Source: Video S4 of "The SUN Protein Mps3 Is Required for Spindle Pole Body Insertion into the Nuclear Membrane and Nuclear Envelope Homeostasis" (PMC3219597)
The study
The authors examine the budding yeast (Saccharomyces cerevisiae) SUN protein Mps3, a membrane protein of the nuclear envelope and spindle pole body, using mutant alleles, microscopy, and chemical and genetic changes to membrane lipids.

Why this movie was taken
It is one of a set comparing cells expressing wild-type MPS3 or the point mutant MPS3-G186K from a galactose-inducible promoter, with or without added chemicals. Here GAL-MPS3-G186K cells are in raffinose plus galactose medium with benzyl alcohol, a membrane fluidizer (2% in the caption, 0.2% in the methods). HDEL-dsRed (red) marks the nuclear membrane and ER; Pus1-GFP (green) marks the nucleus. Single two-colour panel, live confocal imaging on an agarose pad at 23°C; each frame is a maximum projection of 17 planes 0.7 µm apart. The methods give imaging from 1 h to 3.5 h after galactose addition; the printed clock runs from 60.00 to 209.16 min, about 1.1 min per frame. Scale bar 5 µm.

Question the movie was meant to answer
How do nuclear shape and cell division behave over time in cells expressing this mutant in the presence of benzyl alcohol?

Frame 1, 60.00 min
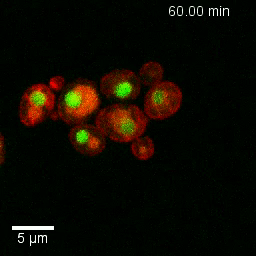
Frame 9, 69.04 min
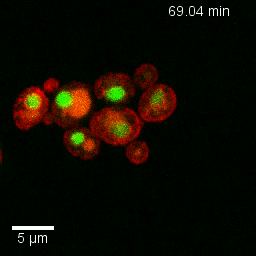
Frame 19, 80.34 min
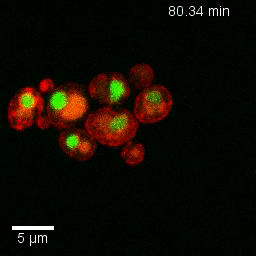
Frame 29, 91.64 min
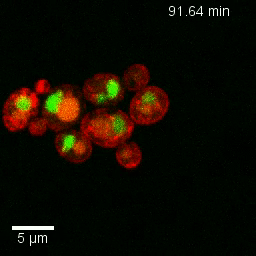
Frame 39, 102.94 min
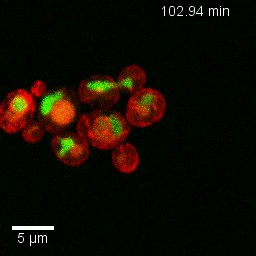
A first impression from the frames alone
Nucleus and probable vacuole swap roles: first the nucleus is round and the body irregular, later the body is a sphere and the nucleus is moulded to it. Seen: until about 80 min Pus1-GFP fills a round nucleus, while the adjoining body is irregular and at times indented. By about 92 to 94 min the body is nearly spherical and the nucleus has become angular, then a crescent following its surface. Established: when two closed compartments press together, the softer or slacker one takes the shape of the stiffer one, and expanded yeast envelope can be templated by the vacuole. Inference: the switch may mark the moment the envelope gained excess area or lost tension, or the moment the vacuole swelled or rounded by fusion. This contact could act as an internal gauge of envelope tension. Benzyl alcohol could also soften both membranes. The notes describe the crescent but not this exchange of shapes.

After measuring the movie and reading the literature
Round nucleus becomes crescent on a rounding neighbour
In one yeast cell, a round nucleus that bulged into a lobed neighbouring compartment (probably the vacuole) became, within about ten minutes, a crescent lying on a now-spherical compartment; why is not settled, because only this one cell shows the full exchange and no vacuole or membrane-tension marker was used.

What cannot be tested comes first: this movie has no vacuole marker, no z-stacks and no measure of membrane tension, so the cause of the change stays open, and the full change is seen in one cell.

In that cell the first reader's observation holds. A round Pus1-GFP nucleus bulges into a large HDEL-dsRed body, probably the vacuole. At frame 28-29, near 91-92 min, the nuclear face touching the body goes from convex (about +1.4 per um) to flat and then concave, at nine threshold settings; eccentricity rises from 0.37 to 0.87. The body's free edge becomes about twice as circular at frames 24-30, but its rounding is gradual and it starts out with moving lobes rather than a simple dent. It does not enlarge.

Did the nucleus go slack, or did the vacuole stiffen? The neighbours do not decide it. At a middle threshold 4 of 6 nuclei lose solidity at frames 33-35, which suggests a shared nuclear change; but only two of these breaks are strong, several move with the threshold, and the far left nucleus never changes. The bottom cell, the other pair measured, goes against simple moulding: its nucleus distorts, yet its face on its own orange body stays convex until about frame 70, its protrusions bending round dark voids instead, and that body grows by about 23%. I favour a slack envelope at about even odds, with a vacuole-led change the main rival. Excess membrane is not shown: a nuclear volume loss near 10% would give the same outline.

Elsewhere, only Video S2 offers a comparable pair. Without benzyl alcohol it shows a slow partial version: the body rounds (solidity 0.82 to 0.92) as the nuclear face flattens, never concave in 10-frame means. The field-wide loss of roundness, from 4% to about 40% of nuclei, is larger here than in the four other movies, which stay at or below 18%, but it counts 6-7 nuclei in one field and cannot be assigned to the drug.

The source paper calls these nuclei "somewhat abnormal"; Figure 5 gives one late time and Figure 3 has no benzyl alcohol. A malleable envelope bending round a stiffer vacuole is in print. What remains is a reversal of contact curvature in one cell: a new case of a known kind. Z-stacks, a vacuole marker and an osmotic shift would decide it.

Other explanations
Vacuole-led (about 28%): the vacuole absorbed its lobes or gained turgor, became stiffer and flattened the nucleus. For: body lobes go and its edge rounds at frames 24-30, at or just before the nuclear change; the bottom cell's body enlarges over the same frames; in Video S2 the body also rounds as the nuclear face flattens. Against: no enlargement of the left body; the bottom nucleus does not flatten on its enlarging body.
Rotation or overlap in depth (about 10%): an existing concavity turned into view. For: depth overlap early, projections only. Against: the later 3.3 um nucleus would need to be seen end-on as a 2.1 um disc steadily for about 30 min.
Ordinary shaping before mitosis (about 10%): this cell sends its nucleus into the bud at about 167-172 min. For: squeezed G2/M nuclei are known. Against: other nuclei change close in time, though only two firmly.
Image artefact (about 2%): checks clean.

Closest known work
Nearest: PMC9375157 (opened, passages). In nocodazole arrest the "malleable" envelope bends round a "stiffer" vacuole acting as template; about 20% of S/G2/M nuclei look squeezed between vacuole and wall; time-lapse of nuclei elongating. Same: crescent nucleus on the vacuole and the mechanical idea. Differs: different arrest; passages read do not describe a round nucleus first denting a vacuole which then rounds.
PMC10298490 (opened, passages): review of the same idea.
PMC2222239 (opened, passages): galactose-induced Esc1 envelope sheets start at the junction and extend along the vacuole, live.
PMC12090705, PMC1993828 (abstracts only): excess envelope in nem1; vesicle-like mechanics in fission yeast.
Left as new: only the reversal of contact curvature, live, in one cell.

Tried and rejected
Withdrawn from the first version: that the bottom cell's body did not change (it grows about 23%), that this cell shows the nuclear half of the moulding (its face stays convex), and that synchrony among nuclei is firm (threshold-dependent). Video S2 was first scored as no repeat by eye; measured, it is a slow partial one.
A check seeds for "uppermid" and "centre" both followed the centre cell; redone in a check. A check body mask for the left neighbour followed the wrong object; discarded. The field-wide share of nuclei below 0.9 solidity (0.04 to 0.40-0.44) rests on only 6-7 nuclei of one field. Swelling of the left body was tested and not seen. Left-neighbour cell outline falls slightly (about 23 to 21 um2, frames 1-50) while the right and bottom cells grow, so a small cell-specific volume loss is possible. Searches on vacuole contact and on benzyl alcohol found no paper on this reversal.

